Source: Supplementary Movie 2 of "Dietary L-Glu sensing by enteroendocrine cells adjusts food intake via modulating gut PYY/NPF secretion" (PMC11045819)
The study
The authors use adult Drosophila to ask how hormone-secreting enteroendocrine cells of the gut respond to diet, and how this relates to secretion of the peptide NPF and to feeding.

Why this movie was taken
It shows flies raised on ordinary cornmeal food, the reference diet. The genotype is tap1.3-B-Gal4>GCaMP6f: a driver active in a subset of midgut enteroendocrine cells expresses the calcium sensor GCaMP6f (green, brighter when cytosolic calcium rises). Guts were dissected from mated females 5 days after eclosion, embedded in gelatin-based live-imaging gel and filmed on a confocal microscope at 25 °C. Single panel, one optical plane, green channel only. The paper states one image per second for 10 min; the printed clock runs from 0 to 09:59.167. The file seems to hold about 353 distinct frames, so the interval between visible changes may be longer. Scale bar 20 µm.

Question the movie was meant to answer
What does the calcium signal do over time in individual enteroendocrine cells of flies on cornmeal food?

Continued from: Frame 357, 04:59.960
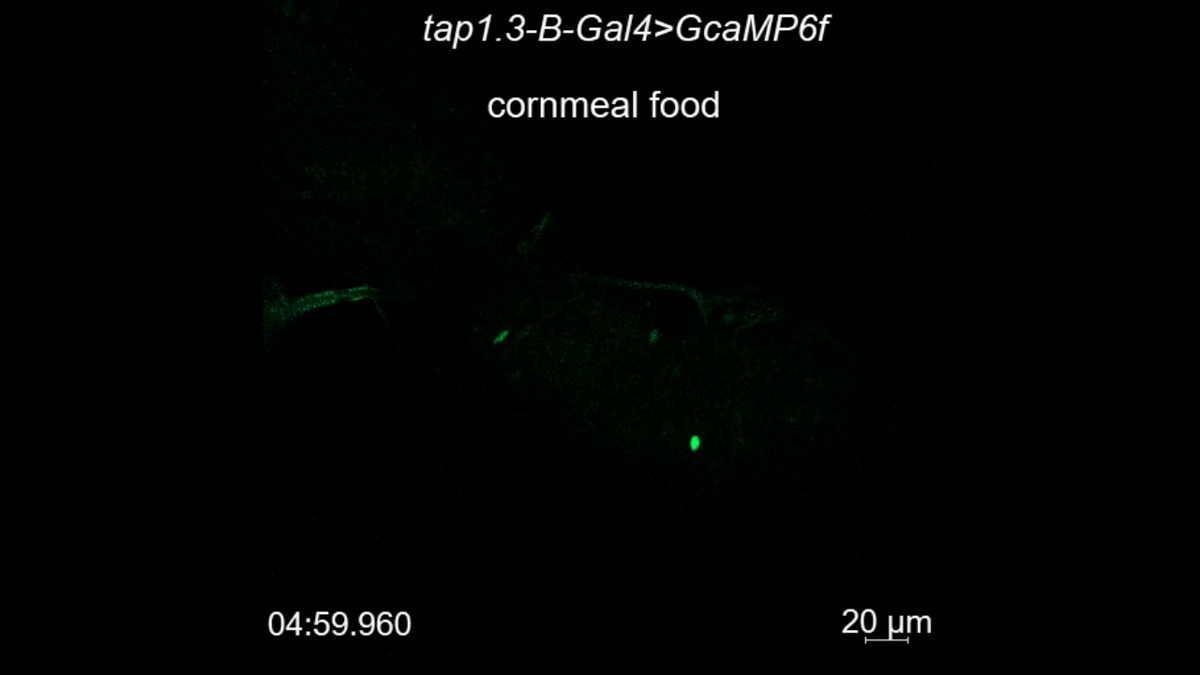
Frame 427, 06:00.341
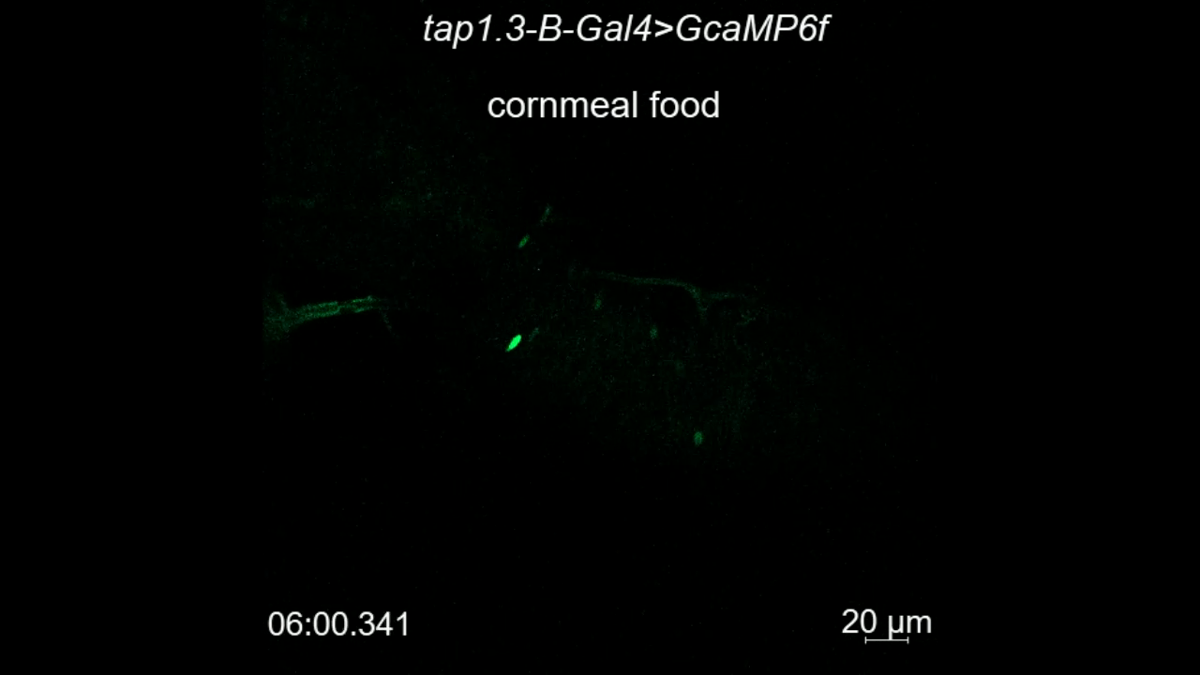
The lowest enteroendocrine cell completes another burst and returns to rest, and the outer cell of the distant pair then fires again. The lowest cell keeps high calcium through about 05:30, is clearly dimmer by 05:40 and faint but still in view by 05:50. Its decline over 10–20 s, while the single cell between them barely changes, fits pumps clearing calcium as entry or store release tapers.

The outer cell stays low until 05:46 and is fully bright at 05:48, in the same sample as an abrupt gut shift. It lay in a similar position during earlier shifts without brightening, so this is calcium, and as at 02:33 the contraction may have helped trigger it. Its partner stays faint. Its rises are now about 42, 62 and 91 s apart, so it is an irregular firer rather than a clock.

Weaker cells fire as well. The edge cell near the single cell brightens in one sample at 05:05 with little movement and halves in about 9 s. The strand-end cell appears with a brief gut shift at 05:22 and decays slowly after the gut returns. At 05:53, about 5 s after the outer cell, the edge cell and the cell at the edge outline rise together in nearly still tissue. Signalling therefore involves more cells than the two strongest, with some clustering in time that may reflect the contraction or chance.

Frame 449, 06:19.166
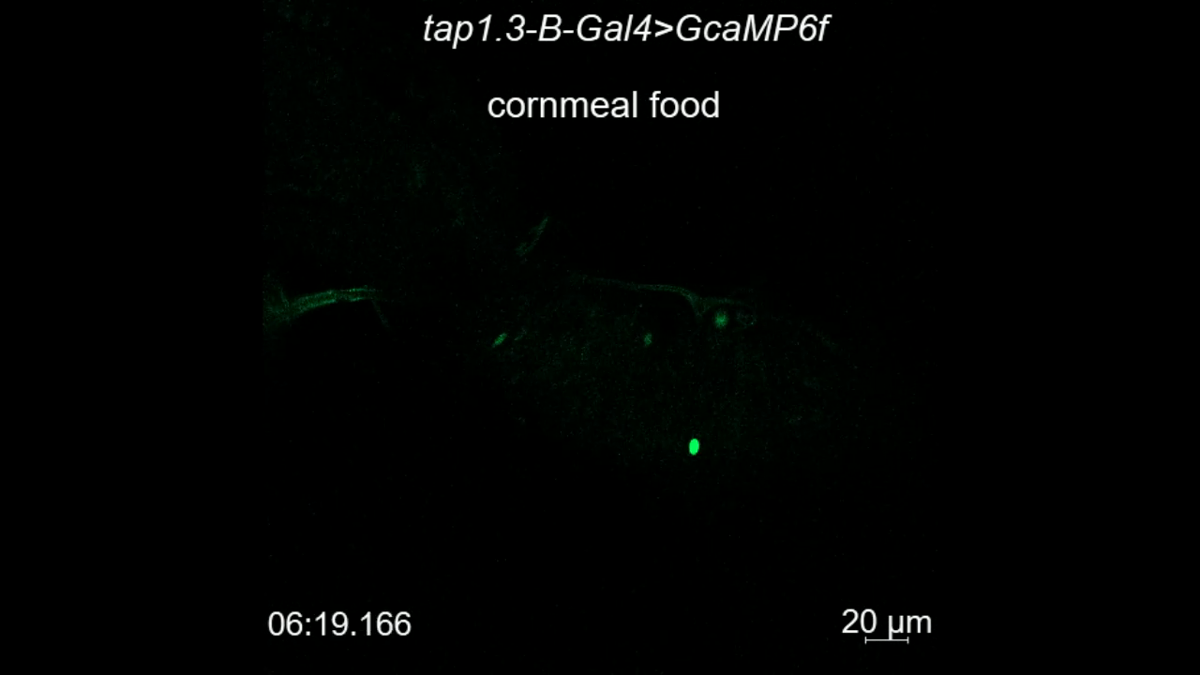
The outer cell of the distant pair clears its calcium, and then the lowest enteroendocrine cell fires again. The outer cell fades steadily from about 06:03 to a weak level by 06:19, probably as pumps outpace a tapering supply. Its roughly 7 µm shift with the relaxing gut may add some focus loss, although its faint partner and the single cell stay in view. The edge-outline cell and the edge cell near the single cell, which rose at 05:53, also fade.

The lowest cell is faint but visible until 06:17, then reaches full brightness in the next sample, at 06:19. That rise takes under 2 s with no visible movement, so abrupt calcium entry or store release is likely. Its rest lasted roughly 30 s rather than a minute, so recovery time is variable. Neither strong cell is high just before the new burst, which fits independent firing, although delayed inhibition remains possible.

A different cell, under the far bend of the edge strand and about 35 µm from the single cell, brightens from about 06:09 to 06:17, then eases slightly. It first appears just after the gut relaxes, so focus could explain its arrival, but most of its brightening comes with little movement, which favours a modest calcium rise. Its climb over about 8 s is slower than the other rises.

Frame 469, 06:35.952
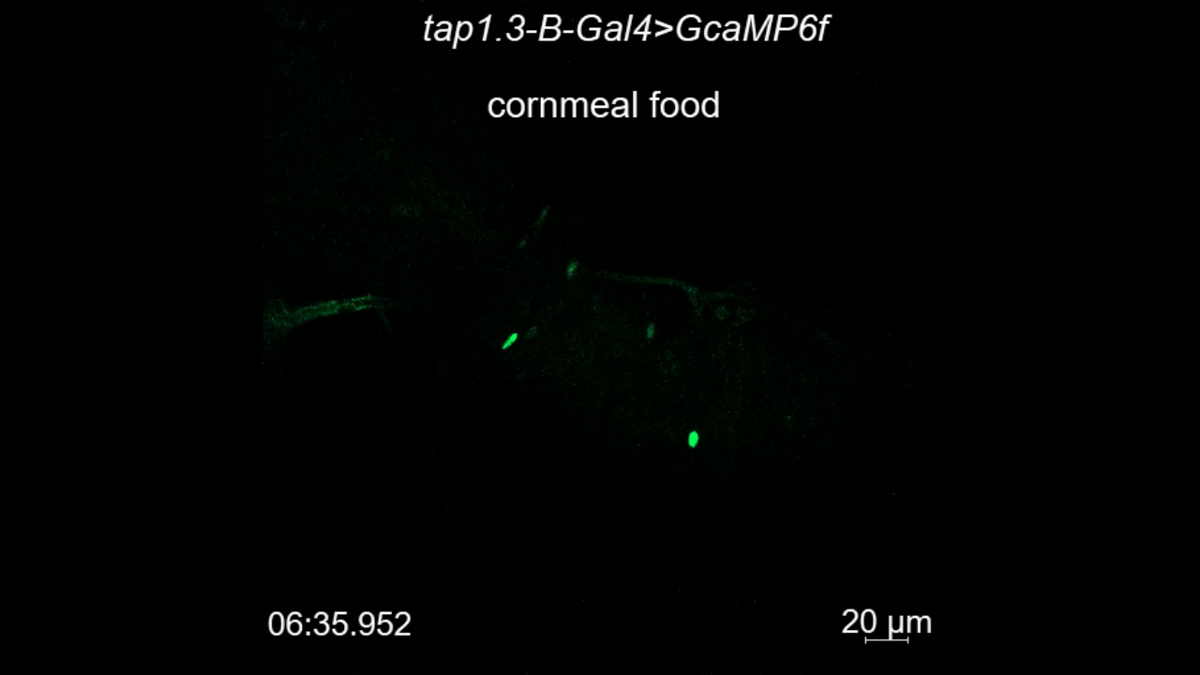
The lowest enteroendocrine cell recharges before its calcium has cleared, and the outer cell of the distant pair then fires as well. The lowest cell dims partway from about 06:25 to 06:31 but is fully bright again in the next sample, at 06:32. Its surroundings barely move, so calcium entry or store release probably resumed against ongoing clearance, as around 02:43.

The outer cell stays faint until 06:34, then flares by 06:35, roughly 48 s after its previous rise. The tissue shifts about 5 µm in that same sample, but the partner and the single cell stay faint and in view, so focus alone is an unlikely cause. Its rises at 02:33 and 05:48 also came with an abrupt gut shift, so contraction may help to trigger this cell, although several other shifts left it quiet. Both strong cells are now high together, which weakens the delayed-inhibition idea; the lowest cell refilled about 3 s before the shift, so contraction does not explain its rise.

The strand-end cell, about 45 µm from the outer cell, reappears by 06:24 and persists while its neighbours hardly move, so a modest calcium rise is plausible. The cell under the far bend of the strand slowly fades.

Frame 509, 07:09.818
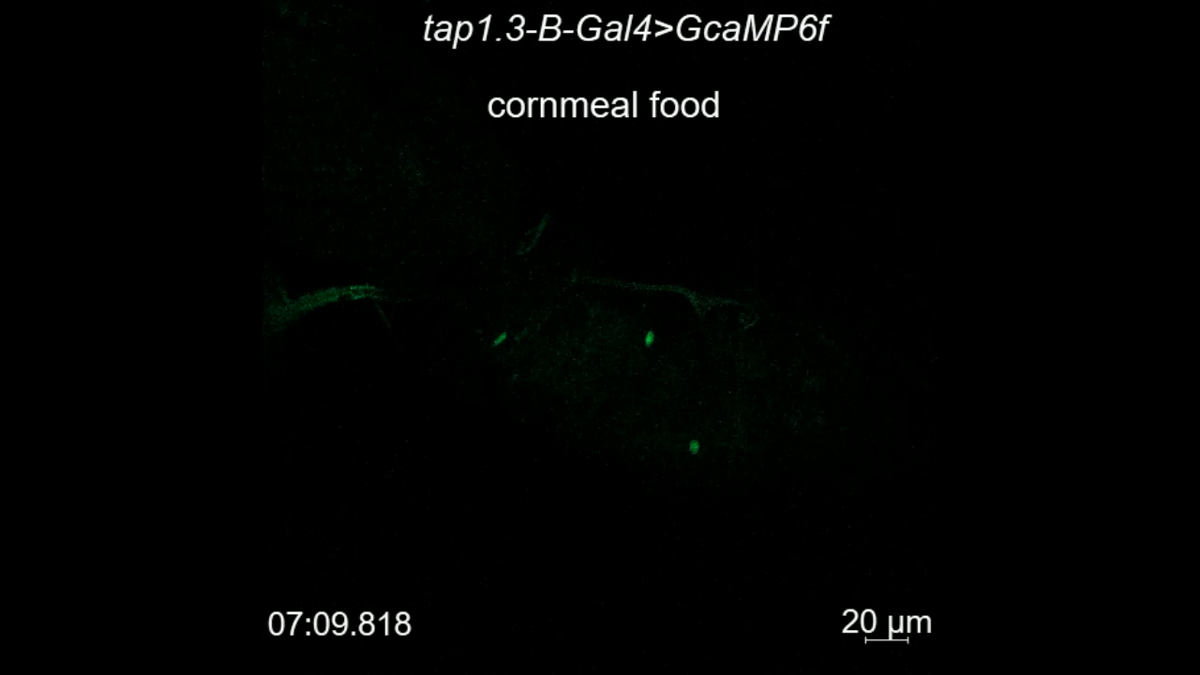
The single enteroendocrine cell lying between the two active ones, quiet for several minutes, now fires, so three separated cells hold high calcium together. It is faint at 06:36 and fully bright at 06:37, and stays high for about 25 s, so calcium entry or store release is likely. Strong signalling therefore extends beyond the lowest cell and the distant pair.

The lowest cell recharged first, at 06:32, then the outer cell of the pair about 100 µm away, and about 1.7 s later this cell, about 55 µm from the lowest. That order does not fit a simple wave spreading from the lowest cell. The outer and single cells both rose within 2 s of the abrupt gut shift at 06:36, so contraction is a plausible shared trigger for those two; chance remains possible.

All three then wind down. The lowest and outer cells are clearly dimmer by 06:59, while the single cell weakens mainly after 07:01, which suggests calcium clearance in each cell. The strand-end cell is brightest around 06:42 and is already fading before the gut relaxes at about 06:54, so clearance as well as focus may explain its loss.

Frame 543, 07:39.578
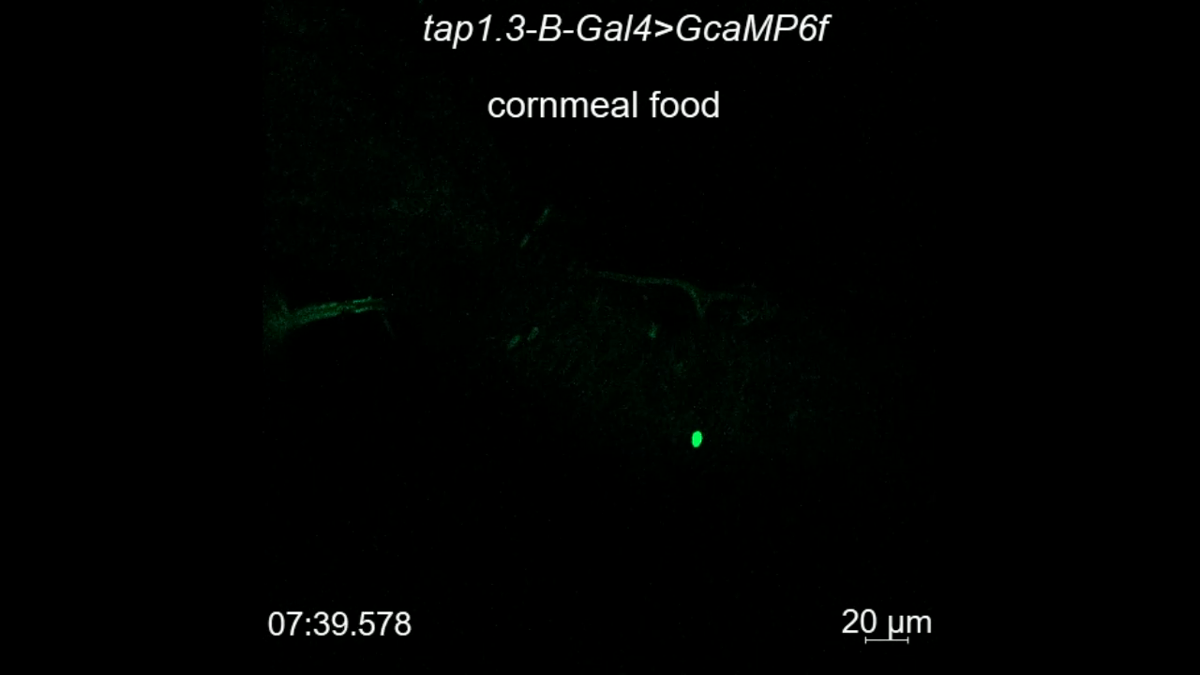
The lowest enteroendocrine cell fires again while the other two recently active cells return to rest. It stays weak through 07:16, reaches full brightness in the next sample with almost no tissue movement, and is still high at 07:39. Abrupt calcium entry or store release followed by roughly 20 s of sustained supply would explain this, although sensor saturation could hide smaller pulses. It had been dim for only about 15–20 s, so its rests range from seconds to about a minute.

The single cell fades to near baseline by about 07:20 and the outer cell of the pair declines more gradually, probably as pumps clear calcium. Neither follows the lowest cell this time, so its burst is not sufficient to recruit them, and the earlier three-cell overlap looks more like chance or a separate shared stimulus.

The strand-end cell brightens modestly in one sample at 07:13 with almost no tissue movement, then fades over about 10 s, which fits a small calcium transient. The pair's partner becomes clearer after about 07:31 as the gut deforms, so focus is the likelier explanation for that cell.

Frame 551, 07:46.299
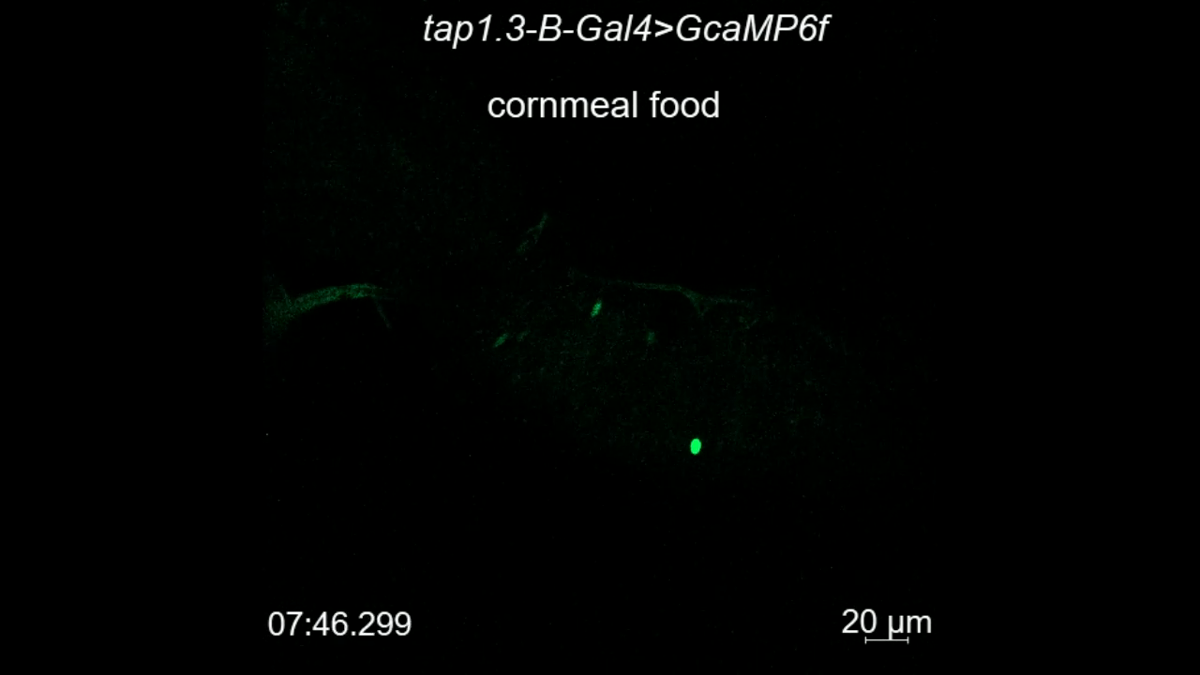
The lowest enteroendocrine cell sustains high cytosolic calcium, now for about 26 s since its last rise, while the cell near the gut edge, about 45 µm from the distant pair, probably begins a modest calcium rise of its own. The gut-edge cell is invisible at 07:42, appears by 07:44 and is brighter still by 07:46, becoming the second brightest cell.

Its arrival may owe something to focus, because the gut is deforming: the distant pair shifts roughly 6 µm over the interval, and the edge outline changes from two spots to one continuous structure. Its further brightening comes with almost no displacement of that cell, and the single cell about 30 µm away stays faint and steady, so calcium entry or store release is a reasonable reading. Its decline would test this.

The pair stays low, and the inner partner fades again as the tissue shifts, supporting focus as the cause of its recent appearance.

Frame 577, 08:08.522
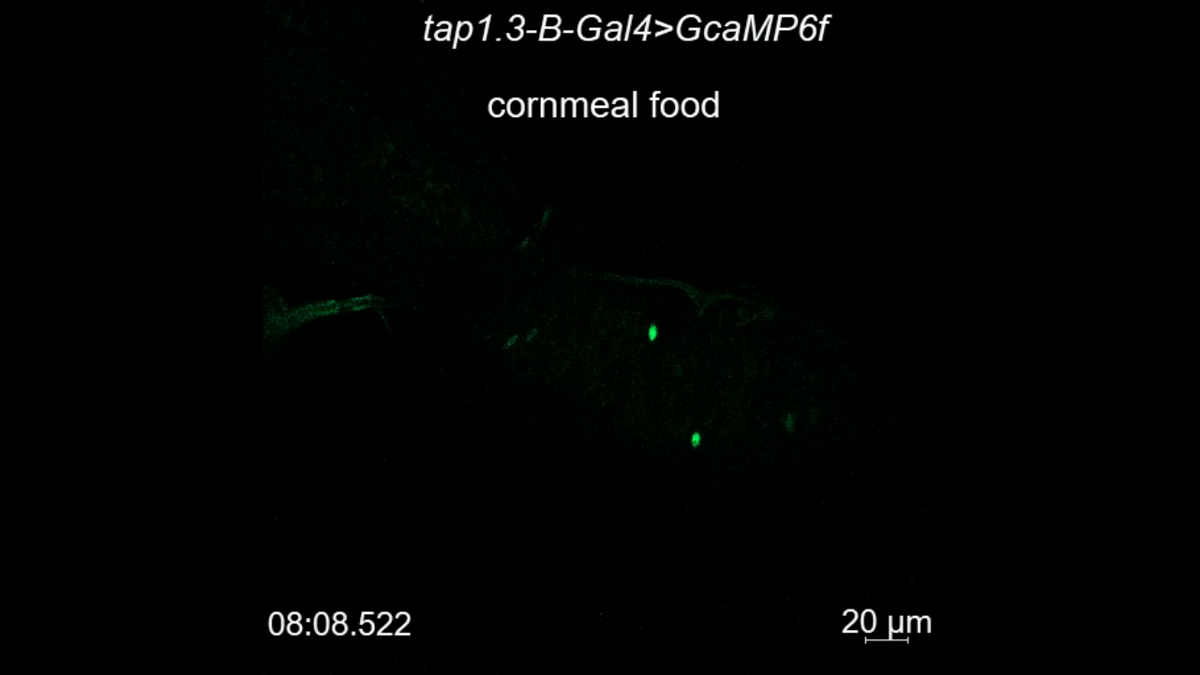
The single enteroendocrine cell between the distant pair and the lowest cell fires again, as the lowest cell's long calcium plateau starts to end. The single cell is faint at 07:58 and fully bright by 08:01 with almost no movement, so abrupt calcium entry or store release is likely. This comes about 80 s after its last rise, showing that it too fires repeatedly. It follows the lowest cell's rise by roughly 40 s, against about 5 s before, and the pair stays quiet, which argues against recruitment at a fixed delay. The gut is still this time, so contraction is not needed for it to fire.

The lowest cell holds high calcium for about 45 s, then begins to shrink and dim by 08:05 and is weaker at 08:08, probably as pumps outpace supply. A 3 µm shift in the last few seconds may add focus loss.

The gut-edge cell fades by 07:55 without moving while its neighbours stay steady, strengthening the case for a small calcium transient. A faint cell about 55–60 µm from the lowest appears in one sample at 07:56 in still tissue and then fades, so a weak transient is likely there too. An adjacent one appears as the gut deforms after 08:06, more likely through focus.

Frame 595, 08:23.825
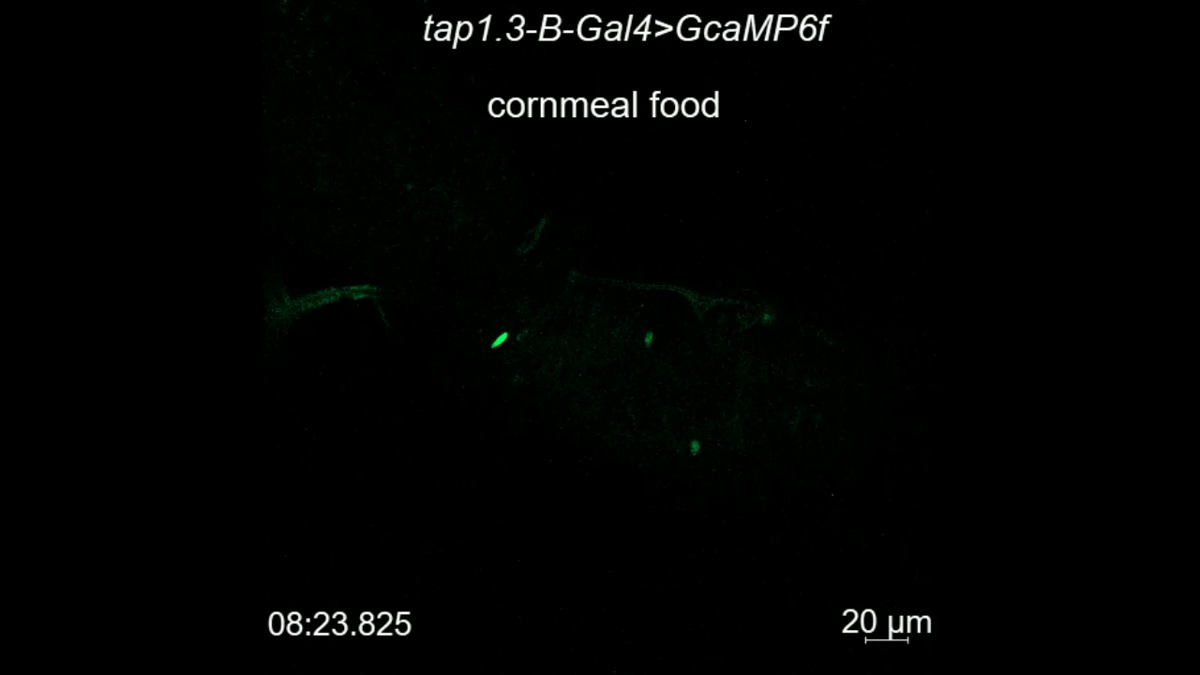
The outer cell of the distant pair fires just as the other two active enteroendocrine cells clear their calcium. It is faint until 08:17, fully bright by 08:18 and still high at 08:23. The tissue shifts about 3 µm during the rise, as the gut relaxes, but the adjacent partner grows fainter rather than brighter, so calcium entry or store release explains the flare better than focus does. This comes about 100 s after its previous rise, its longest rest yet. The recent order was lowest cell, single cell, outer cell, whereas around 06:30 the outer cell preceded the single one, which argues against a fixed relay between them.

The single and lowest cells dim progressively from about 08:12. Their decline starts before the main shift, probably as pumps outpace supply, although movement may add to it later. The single cell was high for only about 10 s, against some 45 s for the lowest, so burst length also varies. The faint pair between them appears in one sample at 08:12, about 5 s after the gut had shifted, and is nearly gone by 08:17; a weak calcium rise and a focus change cannot be separated.

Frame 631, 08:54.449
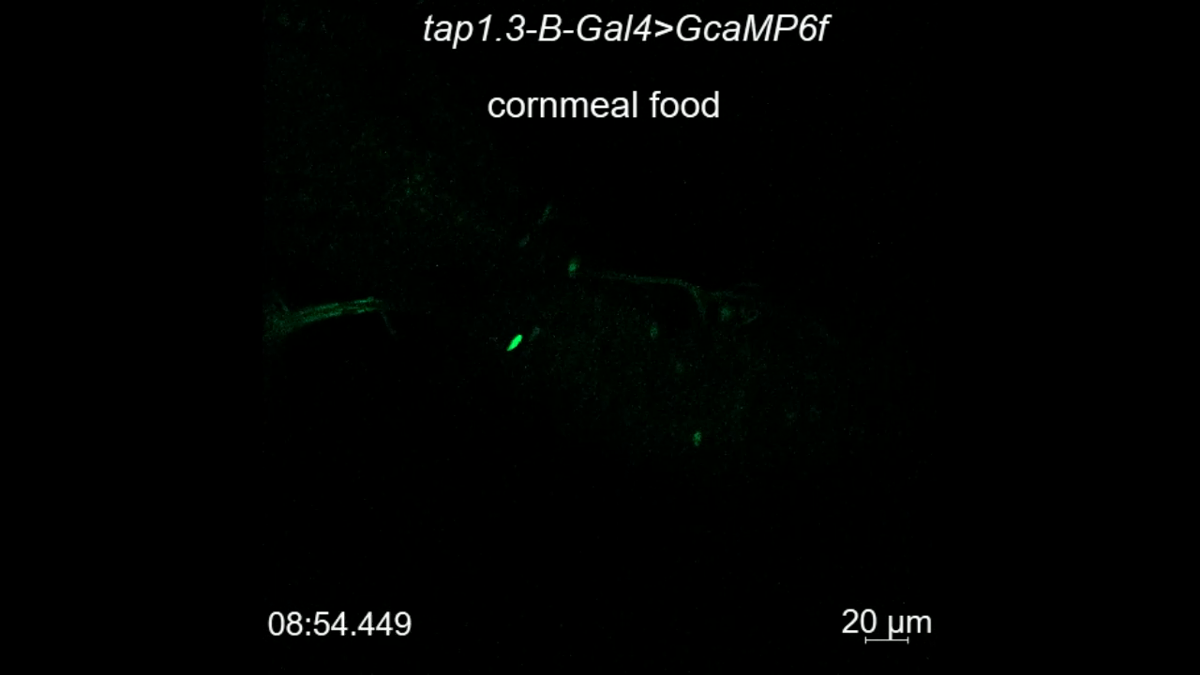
The outer cell of the distant pair clears its calcium and then fires again after its shortest rest since it began firing repeatedly. It dims from 08:28, is weak by 08:39 and stays weak through 08:49, while staying almost still for most of the decline, so pumps and store uptake probably outpace a tapering supply. By 08:51 it is fully bright again, about 32 s after its last rise. Most of its roughly 7 µm shift is over by 08:49, when it is still faint, and its partner stays faint. Renewed calcium entry or store release therefore explains the flare better than focus. An abrupt gut shift about 3 s earlier repeats what was seen at 02:33, 05:48 and 06:36, so contraction may help to trigger this cell, though its rises at 03:15, 04:19 and 08:18 did not closely follow one.

The strand-end cell about 45 µm away appears in one sample at 08:35 with little movement and persists, so a modest calcium rise is likely. The cell under the far bend of the strand jumps to a clear signal at 08:42, about 5 s before the gut shifts, and a faint cell far beyond the lowest rises at 08:39, so both probably have brief calcium transients too. The lowest and single cells stay at rest, so the outer cell refires without them.

